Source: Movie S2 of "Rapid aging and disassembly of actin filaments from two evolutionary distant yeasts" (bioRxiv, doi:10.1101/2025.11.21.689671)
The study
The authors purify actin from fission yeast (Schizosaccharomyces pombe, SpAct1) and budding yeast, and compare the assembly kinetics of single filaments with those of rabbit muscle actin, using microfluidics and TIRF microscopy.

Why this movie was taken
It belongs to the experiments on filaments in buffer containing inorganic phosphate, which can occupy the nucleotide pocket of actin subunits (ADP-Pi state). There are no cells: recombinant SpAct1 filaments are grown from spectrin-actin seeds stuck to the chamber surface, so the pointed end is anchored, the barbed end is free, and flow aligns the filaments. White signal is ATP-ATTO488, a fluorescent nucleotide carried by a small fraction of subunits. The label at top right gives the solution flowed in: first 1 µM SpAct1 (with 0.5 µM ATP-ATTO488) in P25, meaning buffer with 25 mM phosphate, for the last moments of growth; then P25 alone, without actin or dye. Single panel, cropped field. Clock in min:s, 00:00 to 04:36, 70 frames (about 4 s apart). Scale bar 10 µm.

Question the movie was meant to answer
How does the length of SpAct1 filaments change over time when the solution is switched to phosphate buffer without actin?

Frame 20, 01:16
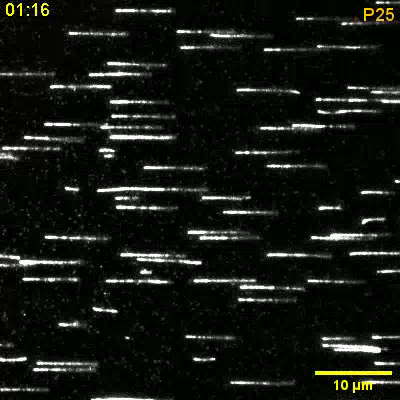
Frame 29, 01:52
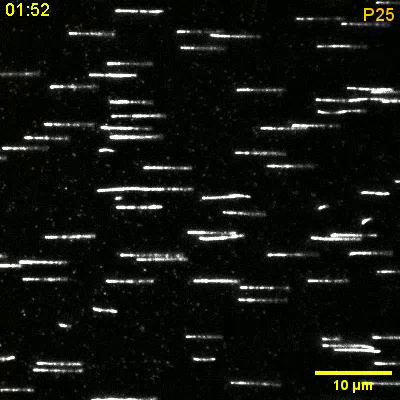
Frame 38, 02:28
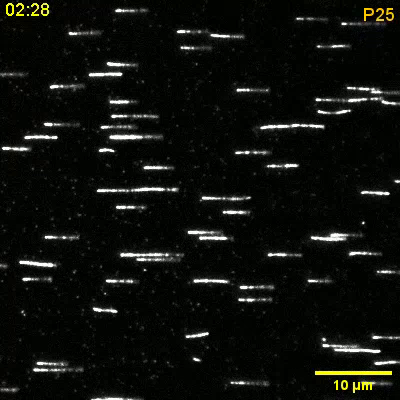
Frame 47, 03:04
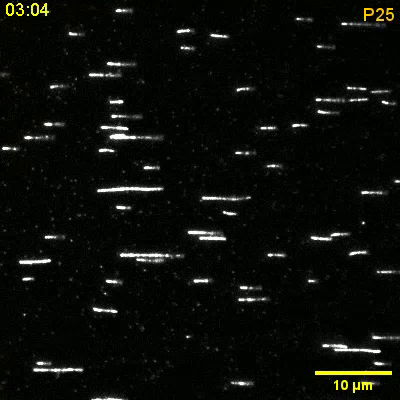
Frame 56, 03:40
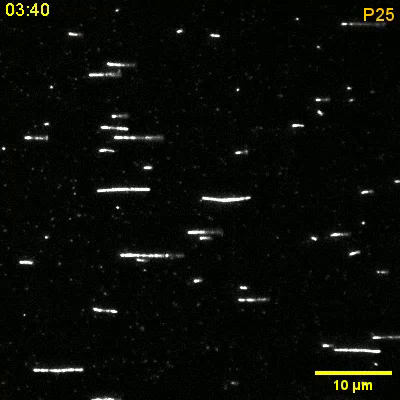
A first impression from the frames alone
Barbed ends stall abruptly and restart at full speed. Frames: filaments shrinking at the usual rate stop between neighbouring frames, hold for about 12 s to more than 1.5 min, and several then resume at the same rate. Some ends neither grow before the switch nor shrink just after it. Inference: the tip behaves as if it switches between two states, active and blocked, instead of slowing in a graded way. Candidates are photo-induced dimers, surface contact, a bound contaminant capper, or a structural state of the SpAct1 end. The movie cannot choose between them.

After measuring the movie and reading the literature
Shrinking yeast actin filaments stop abruptly, some restart
In one movie, 17 of about 39 tracked fission-yeast actin filaments stopped shrinking abruptly and seven restarted at about their old speed; at least four of the 18 stops are tips stuck to the glass, but in seven the tip still waves freely, so something else, untested here, holds those ends.

When actin is washed away, fission-yeast filaments in this movie lose subunits from their free barbed ends at a uniform 20.1 ± 1.4 subunits/s. Against that, the first reader's stalls are real: 18 abrupt stops in 17 of about 39 tracked filaments. Eight pauses in seven filaments ended in view, after about 26-93 s, at near-normal speed. The later track lags the earlier one by the full pause, where undisturbed runs give lags of at most 1.1 frames in 71 windows, so these are not bright fluorophores followed by dark gaps. Holds of only 12-16 s are less trustworthy: five of eight tested look like labelling noise. Two slopes, y238 and y152, are not quite zero.

The cause cannot be settled here: there is no light-dose series and no second shrinkage movie. One rival can be tested. A filament anchored only at its seed waves sideways in the flow. In 4 of 18 stalls the motion at the tip is lower than in all 18 running tips, and matching for distance from the seed leaves three below all and one below 17 of 18. These tips are held by the glass, and two let go and restart. The two clear stalls in growth movie S1 have the same bright, bent tips. In 7 of 18 the stalled tip waves within the running range by both comparisons, five of them well inside it. These appear to be blocked ends on free filaments; two restarted. The other seven are unclear, including two, y235 and y24, that I first counted as free.

The paper covers this partly. Its Methods exclude filaments blocked by the surface, recognised by missing oscillations. The free-waving stalls do not fit that criterion, and I found no mention of pauses. Figure 2 shows one straight trace and mean rates.

The phenomenon is not new. In the same assay, Jégou et al. 2011 reported pauses with widely varying onset, none in growth, and discarded them. A 2012 paper attributes intermittent depolymerisation to photo-induced dimers; I verified only its title. I favour that for the free-tip stalls at about even odds. A lattice defect or trace capper would look the same, and I found no clear rise with time, though 18 events could not show a modest one.

What remains is modest: the pauses occur in SpAct1 labelled through its nucleotide, and tip motion sorts stuck from free. The deciding test is to change the light dose and see whether free-tip stalls, but not stuck ones, change in frequency.

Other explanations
1. Surface sticking for all stalls, about 15%. For: fits 4 of 18 clearly, and the paper names it. Against: 7 of 18 keep normal tip motion. A very short or loose tether is not excluded; y232, y235 and y24 are on the low side.
2. Pre-existing lattice defect, oxidised subunit or oligomer, about 20% for B. Same signature as a photodimer; only light dose separates them.
3. Contaminant capper, about 15% for B. Abrupt and reversible; most ends were growing before the switch, and stalls follow runs in buffer without added protein, but a trace capper is not excluded.
4. SpAct1-specific structural tip state, 5-10%. Nothing here points to it.
5. Overlapping filaments: explains y259 (excluded), complicates y189, y350, y235, y137/x164; does not explain isolated y63, y74, y299, y24.
6. Bright label then dark gap: rejected for the 8 restarts by the lag test; probably explains several of the short uncounted holds.
7. Graded slowing or uneven buffer exchange: not supported; neighbours keep running and most slopes are near zero.

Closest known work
Nearest opened: PMC3181223 (Jégou 2011). Same microfluidic assay; pauses in depolymerisation of individual filaments, widely varying onset, kinetics before the interruption unaffected, more paused filaments over about 10 min, a 50 s pause example (in 80 µM profilin), no pauses in elongation, pauses discarded. Differs: not SpAct1, not ATP-ATTO488 labelling in phosphate; no tip-motion sorting in the passages I read.
Niedermayer 2012 PNAS, 'Intermittent depolymerization of actin filaments is caused by photo-induced dimerization of actin protomers': not opened; title seen in the reference list of PMC5505869 (opened), which invokes photo-induced F-actin dimers.
Kueh 2008, 'Dynamic stabilization of actin filaments': seen only as a reference. PMC10692737 opened, no mention of pauses found. PMC4375888 abstract only.
Left as new: pauses in this yeast actin and labelling, and separation of 7 free from 4 stuck stalls by tip motion.

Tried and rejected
First mobility measure was confounded by shot noise; split-window covariance missed pinning at the very tip; 4-px tip windows moved y197 and y189 to tip-held. A moving-tip control then removed y235 and y24 from the free group; distance matching puts them back inside the range, so I leave them unclear. y197 (0.241) is below all unmatched controls but barely so; called tethered because motion falls towards the tip (0.23 against 0.60 px inward). Matched controls are noisy (some from few frames). Rising stall rate with time: not demonstrable with 18 events. Automatic growth pauses in Movie S1: tracker unreliable. y259 excluded for overlap.

